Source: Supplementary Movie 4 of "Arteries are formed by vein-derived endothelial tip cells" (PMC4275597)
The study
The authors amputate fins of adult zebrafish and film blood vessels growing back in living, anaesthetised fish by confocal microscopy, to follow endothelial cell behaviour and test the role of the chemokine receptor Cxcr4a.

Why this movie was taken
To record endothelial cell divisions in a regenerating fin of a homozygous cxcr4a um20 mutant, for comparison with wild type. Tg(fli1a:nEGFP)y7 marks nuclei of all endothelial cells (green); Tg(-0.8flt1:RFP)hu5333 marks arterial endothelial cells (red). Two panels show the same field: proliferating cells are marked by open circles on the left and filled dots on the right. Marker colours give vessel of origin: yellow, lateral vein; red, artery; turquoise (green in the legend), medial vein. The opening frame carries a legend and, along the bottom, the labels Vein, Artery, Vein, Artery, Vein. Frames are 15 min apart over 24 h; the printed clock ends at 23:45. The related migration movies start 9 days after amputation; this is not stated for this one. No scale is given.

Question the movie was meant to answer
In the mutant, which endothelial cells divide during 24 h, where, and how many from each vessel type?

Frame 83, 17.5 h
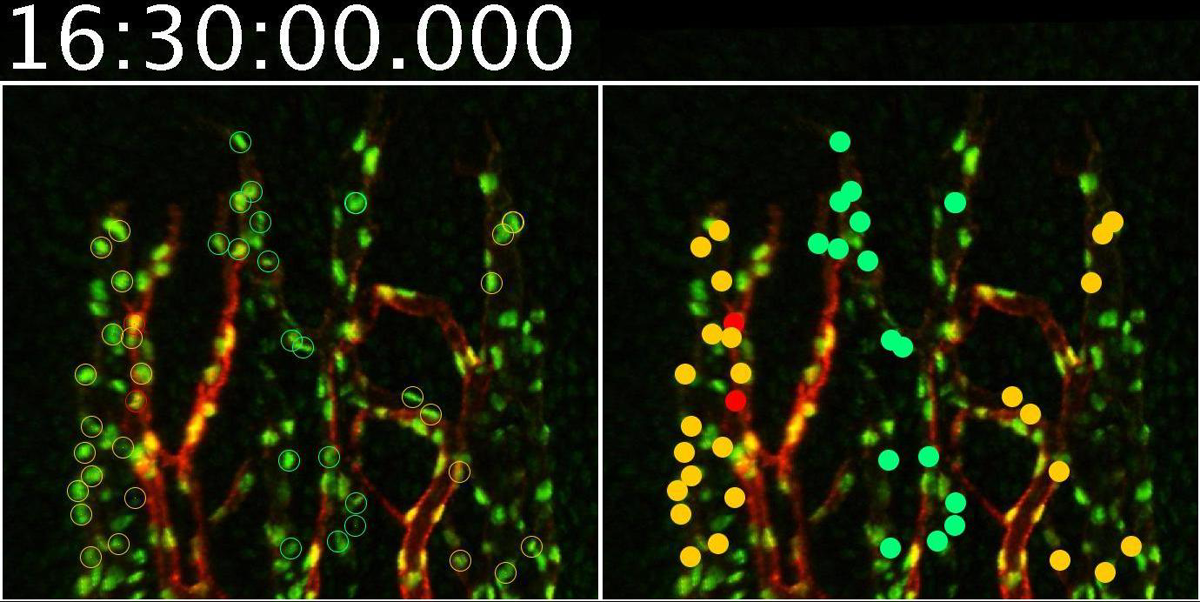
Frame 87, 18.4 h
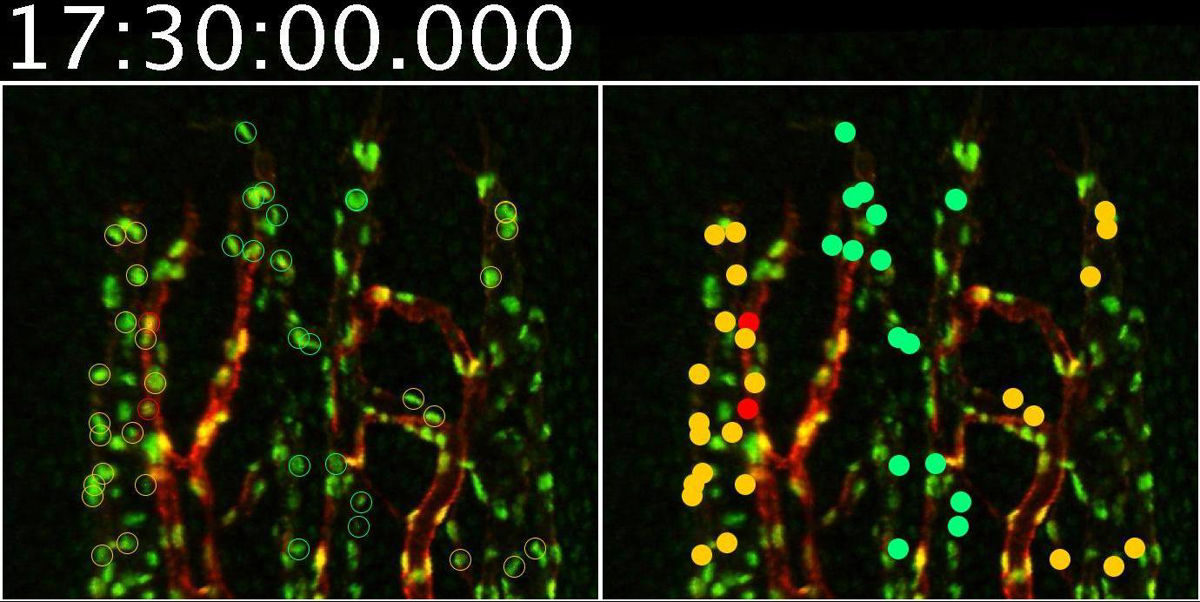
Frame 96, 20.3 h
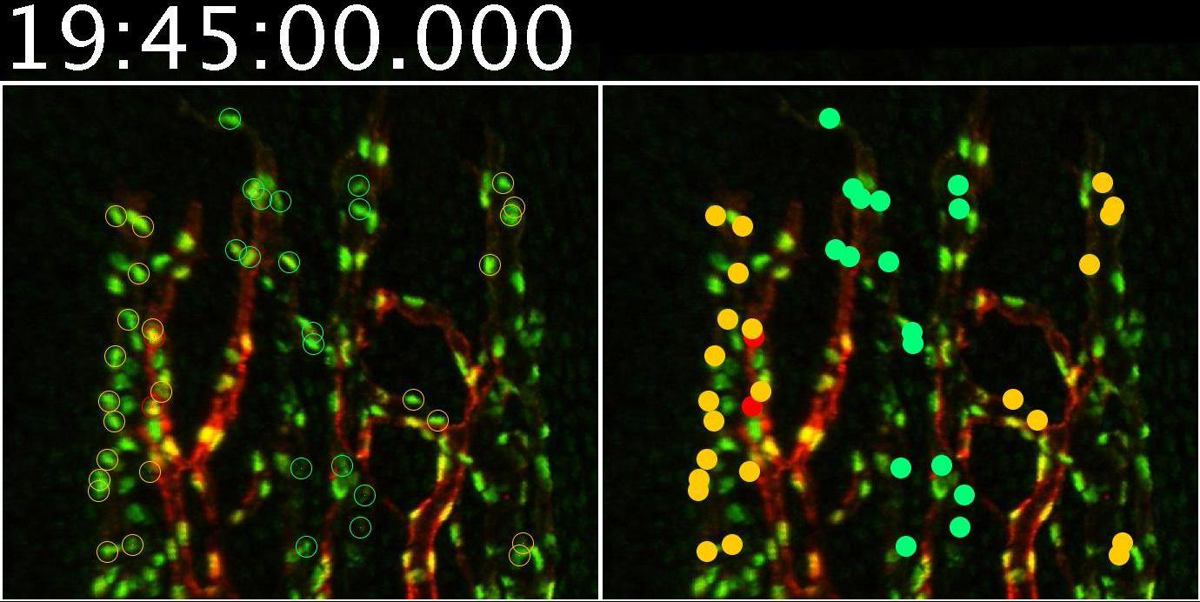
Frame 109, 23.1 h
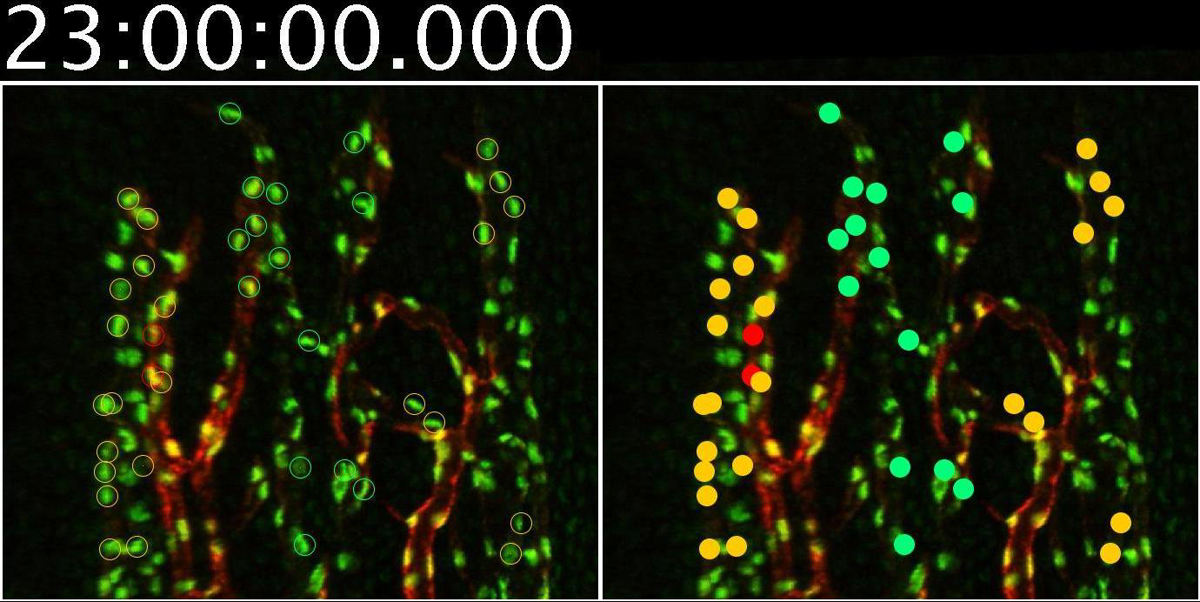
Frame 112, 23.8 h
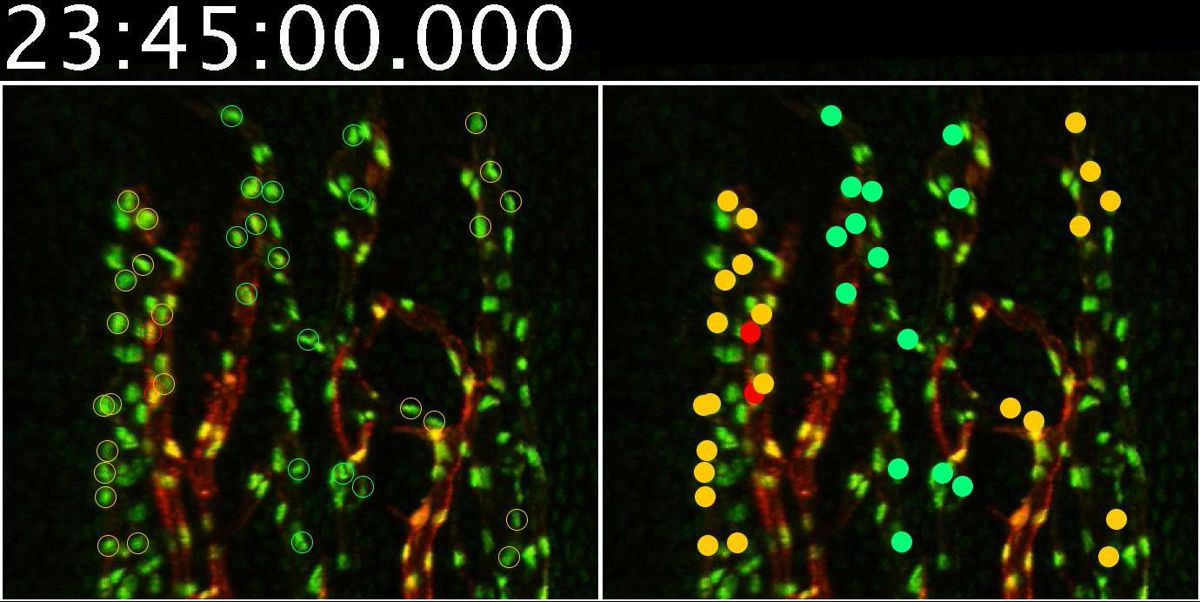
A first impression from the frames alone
A medial-vein-derived cell travels toward the fin base inside the emptied arterial limb. From about 20:00 one marked medial-vein-derived cell leaves the group at the arterial tip and moves proximally along the RFP-positive limb, slowing by 23:45, while the crest sprout points distally. It enters the stretch that lacks bright arterial nuclei from about 11:00. In wild-type regenerating fins, vein-derived cells are known to enter arteries and contribute to them. Inference: the turn from vein into artery is not abolished without Cxcr4a, though it may be late or rare, and an empty stretch of vessel may invite it. This is one cell in one fish, and lying over the artery does not prove it is in the wall.

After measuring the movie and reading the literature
Vein-derived cell backtracks into mutant artery limb
In one fin lacking Cxcr4a, a single cell that the authors traced to a vein slides backwards along an arterial tube that had stood empty for about ten hours, resembling a small, late version of the U-turn that the paper says is lost in this mutant.

During fin regeneration, the source paper argues, arteries are built by vein-derived cells that reach the front, turn and travel backwards, and this turn fails without Cxcr4a. The first reader noticed one mutant cell that seems to break the rule. The movement is real. Its meaning is less certain: no optical sections, flow record or second mutant fish is available.

The nucleus can be followed without marks. From 19:30 to 23:45 it moves 36 px toward the fin base, about 18 um by a scale read by eye, fast at first and then slowing, while its neighbour moves 15 px the other way. Field and vessel shifts are 2-6 px, so drift is excluded.

The tube it enters had been vacated at 10:00-10:45 and stayed empty for about ten hours, so the gap alone did not draw the cell in promptly. The limb loses more than half its red signal while other arteries keep most of theirs. It may be regressing, which leaves room for passive rearrangement.

How rare is this? In the last four hours, 1 of 10 followed medial-vein cells and 1 of 18 lateral-vein cells in the mutant descend 10 px or more at Movie 5 scale. In wild type it is 8 of 13 and 3 of 12. Over the last eight hours the mutant has 1 of 9 and 1 of 17, wild type 5 of 10 and 6 of 11. A second medial cell appeared to slip below the crest, but this stricter count does not score it. The paper's main claim, a severe loss of turning, therefore stands; only its absolute wording is too strong for its own movie. Each genotype is one fish and the counts are approximate.

The figures contain the event. Fig. 5b plots the dot in the artery and Fig. 5f draws a regenerated artery connecting vein and old artery, yet the legend says persistent migration. I found no turn count in the text passages or figures read.

The cell's vein origin is the authors' label. Its lineage had sat at the arterial crest and looked red-positive by 06:45. Measured red/green is 0.68 at 19:45, between vein-derived (0.51) and artery cells (1.24). Being in the wall is also inferred from a projection.

Best reading: one late, short, possibly residual turn along an old arterial track. Vein-to-artery entry is known in wild-type fins, and venous cells entering arterial vessels is known in embryos. I found no report of it persisting in all-mutant cxcr4a fins. The other two mutant movies, scored for turn number, time and depth, would decide.

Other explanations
1. Drift or focus: under 5%; shifts of 2-6 px against 36, neighbour moving the other way.
2. Already a crest or arterial cell, so no vein-to-artery turn: about 30%. For: its lineage sits at the crest and looks yellow by 06:45, and the vein origin is the authors' label. Against: crest blue cells measure about 0.75 red/green at time 0 and the cell 0.68 at 19:45, versus 1.25 and 1.24 for artery cells. Intermediate, so not excluded.
3. Cell above or below the limb: about 20%. Extra red on overlap fits this too.
4. Passive rearrangement as the limb regresses: about 20%. The limb fades, and artery cells also drift proximally in this window (median +2 px half scale), far less than this cell's +19.
5. Empty stretch invites the cell: cannot tell. It stood empty about 10 h before entry, against an immediate pull; no flow data.
6. Tracking swap: about 5%; seen in frames without marks.

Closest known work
Nearest: PMC4275597 (source, opened). Same: backward vein-to-artery migration, described in wild type; this very mutant cell is plotted in Fig. 5b; mutant cells join arteries in mosaics. Differs: its text says turning fails in the all-mutant fin. Left as new: one tracked exception, late and short, in an all-mutant fin.
PMC6294260 (opened, passages): in embryonic trunk vessels venous cells migrate upstream and displace arterial ones, the vessel becoming a vein; flow-driven, no Cxcr4a test.
PMC8918813 (opened, passages): vein-to-artery migration balances cell numbers; WASp, no chemokine mutant found.
PMC4448146 (abstract only): coronary artery defects without CXCL12/CXCR4.
No search returned a paper on residual turning in cxcr4a mutant fins.

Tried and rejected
Drift: rejected by registration and by the neighbour. Bleaching as sole cause of limb fading: rejected, since other arteries stay bright. Track swap: rejected in unmarked frames. Prompt invitation by the vacancy: not supported, 10 h delay. My earlier claim of at least two medial and two lateral cells was narrowed: in fixed windows only one of each passes 10 px, and a second lateral cell moves 7 px; manual reading gave that cell 13 px. The dot trackers lose cells where dots overlap (10 of 11, 18 of 19, 13 of 14, 12 of 14 kept in the last window; fewer in longer ones), so counts are approximate. The longer-track counts over 20 px (wild type 12 blue, 10 white; mutant 1 and 1) may include fragments. The first kymograph script failed and was rerun.

